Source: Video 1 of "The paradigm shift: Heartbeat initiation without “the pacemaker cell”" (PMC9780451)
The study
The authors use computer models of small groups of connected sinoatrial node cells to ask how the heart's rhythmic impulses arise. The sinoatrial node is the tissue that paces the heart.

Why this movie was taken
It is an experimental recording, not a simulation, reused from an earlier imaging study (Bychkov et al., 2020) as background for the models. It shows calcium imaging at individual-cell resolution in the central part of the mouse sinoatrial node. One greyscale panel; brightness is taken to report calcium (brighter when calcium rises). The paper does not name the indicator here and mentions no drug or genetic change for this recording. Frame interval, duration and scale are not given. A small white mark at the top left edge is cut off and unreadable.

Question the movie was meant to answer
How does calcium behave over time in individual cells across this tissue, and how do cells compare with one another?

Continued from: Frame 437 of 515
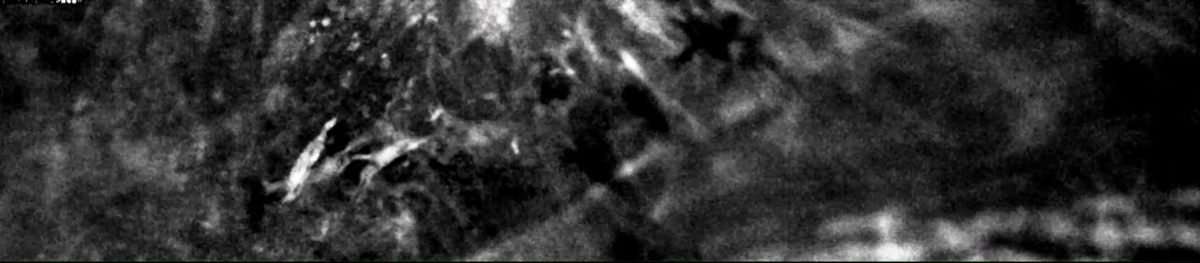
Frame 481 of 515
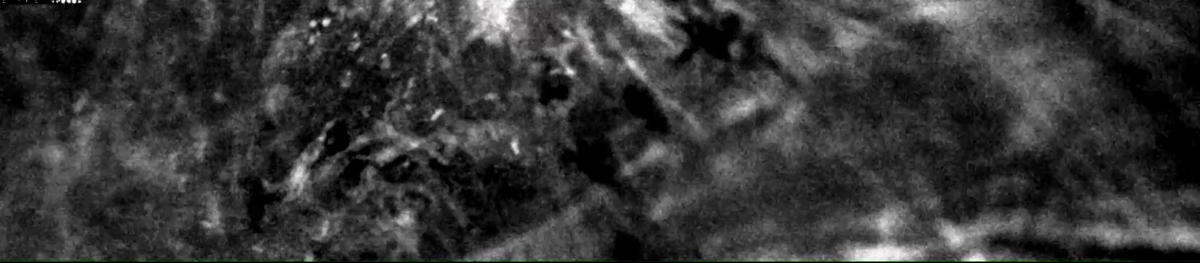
The main band completes another beat and starts the next on time. Its calcium is lowest at frame 444, high at 452, falling by 459 and diastolic by 474, and at 481 it rises again along its length, as the 34-frame period predicts. The mesh-border cell follows the band, while the oblique strand and the arc beside the edge strand have their strong beat, the oblique strand staying bright to about 466.

Slower cells keep other time. In the spindle-shaped cell the wave reaches the end of the body near 445 to 455 and dies away by about 474. Its arrivals at the lower body, near 89, 249 and 393, are about 150 frames apart, more than four band cycles. The branching cell lit at 421 decays slowly and is still above its resting level at 481.

The slender pair appears around 459, is clear at 466 and is gone by 474, before the band fires. This is its eighth flash, and all its intervals fall between 57 and 63 frames, so it is a regular oscillator slower than the band. Whether these are pacemaker cells or non-myocytes remains unknown. The outer far-side strands begin to light at about 480, again on every second beat.

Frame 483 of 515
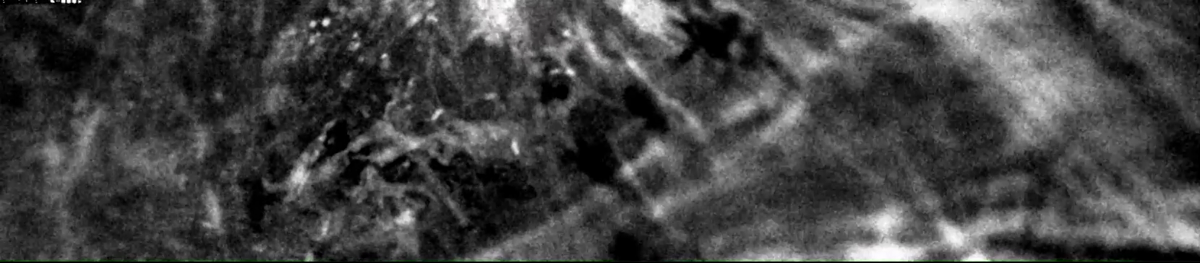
The main band is in the steep phase of its next beat. At frame 481 it shows only a weak, patchy calcium rise; by 482 the tissue between the patches is filling in, and by 483 it is bright along its visible length, with no front moving from one end. This repeats the filling-in at 277 to 279, fitting action potentials that open L-type channels and trigger ryanodine-receptor release almost together in coupled cells.

The strands crossing below the band emerge at 482 and sharpen by 483, and the oblique strands brighten with them, so they lag by a frame or so at most. Their slower course therefore probably lies more in later release or clearance than in late triggering.

Mesh branches, already lit before this beat, brighten only modestly. The spindle-shaped cell's thin profile also strengthens. Beyond the mesh, the outer slender strands brighten in step with the band, their fourth response in a row to alternate beats and their sixth flash in all. Their delay, about 10 frames at first, is now close to zero, so these cells appear to have become entrained to every second beat.

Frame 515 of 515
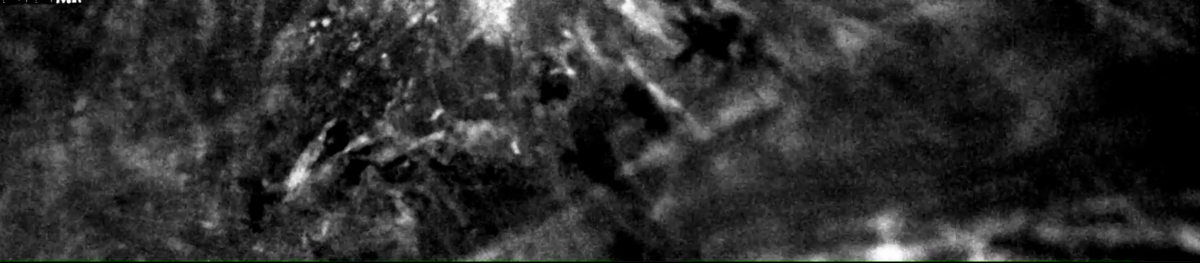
The node finishes the last beat of the recording and returns to diastole. Calcium in the main band is highest near frame 486 to 488, falls steeply through 494 to 499, then only creeps down to the end, again fitting fast release and slower clearance by SERCA and the exchanger. No further upstroke begins; several repeated frames near the end stretch this last diastole, so the missing beat says nothing about the rhythm.

Beyond the mesh, the outer strands lit at 483 to 488 fade by 494 to 499 along with the band. The far-side fan stays dark. The strand curving from the branched dark gap has its strong beat, its eighth in 15, while the arc beside the edge strand is weak.

Other cells hold calcium longer. The branching cell at the end of the mesh, lit since 421, stays above its resting level and rises slightly again after about 503. Midway along the thin process of the spindle-shaped cell, calcium climbs from about 504 and is bright at 515, while the body is at rest: probably another slow wave beginning. The node thus combines a stable band rhythm with neighbours that alternate, keep slower rhythms or fire rarely; their cell types and any pacemaker site remain unresolved.

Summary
The sinoatrial node combines one stable, coupled rhythm with cells that alternate, keep slower rhythms or fire rarely. Known pacemaker physiology pairs membrane currents with ryanodine-receptor release: the action potential opens L-type channels and triggers a cell-wide transient, which SERCA and the sodium-calcium exchanger clear. The movie shows only the calcium, so this mechanism is inferred.

The main band fires 15 times, from about frame 7 to 481, every 33.9 frames (standard deviation about 0.25), with peaks varying by only a few percent. Calcium rises within about four frames without a resolved front (277–279, 481–483) and falls by half about 13 frames after the upstroke. The mesh-border cell follows all 15 beats.

Other cells differ. Two sets of strands are strong on opposite alternate beats throughout. A slender pair fires eight times, about 60 frames apart. A spindle-shaped cell carries slow calcium waves from its thin process into its body, taking some 90 frames, through band beats that do not reset them. Two outer far-side strands flash six times, finally on every second beat. The far-side fan flashes only twice (around 119 and 389), and two long border strands once (212–229). The tissue barely shifts sideways, so contraction is unlikely to explain these patterns, though motion in depth is not excluded.

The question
Largely answered for timing. Calcium cycles regularly in the band, but neighbouring cells differ in period, participation, duration and phase, as earlier imaging of intact node reported: most cells fire with a common period while many fire at other rates or irregularly, or stay silent (PMC9091312). Frames 80 and 115 show the alternating strands, 340–353 and 398–415 the pair at different phases of the band's cycle, 215–310 a spindle-cell wave, and 391–397 the fan. The movie does not establish a pacemaker site, cell types, membrane voltage or convincing local subthreshold releases. Without a frame interval or scale, rates and wave speed are unknown; uneven loading and focus limit amplitude comparisons, and out-of-focus light from the band may supply some of the signal in weak beats.

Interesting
First, strands lying side by side alternate in opposite phase for all 15 beats while the band does not alternate. The curved strand is about 1.7 times brighter on its strong beats, and the arc beside the edge strand about twice. This could be two-to-one capture of each set, or out-of-phase calcium alternans as described in other cardiac tissue (PMC3877395). Confidence is high for the alternation, low for the cause. Simultaneous voltage imaging, with pacing at several rates, would separate skipped action potentials from alternating release.

Second, the slender pair is a regular oscillator slower than the band: its seven intervals all lie between 57 and 63 frames, so it slides against the 34-frame beat. The outer strands behave differently, moving from a delay of about 10 frames toward none at two band cycles, as if becoming entrained. Confidence is high for the pair's period, moderate for the entrainment. Imaging before and after gap-junction block could test how strongly each is coupled.

Third, the spindle-shaped cell repeats a slow wave about every 150 frames along the same path. Release spreading from store to store inside one cell would explain this; the cell might be a pacemaker cell or an interstitial one, such as the S100B-positive cells found within the mouse node's mesh (PMC10150214). Confidence is high for the movement of the signal, low for identity. Staining the same cell for HCN4, vimentin and S100B, and blocking ryanodine or IP3 receptors, would help.

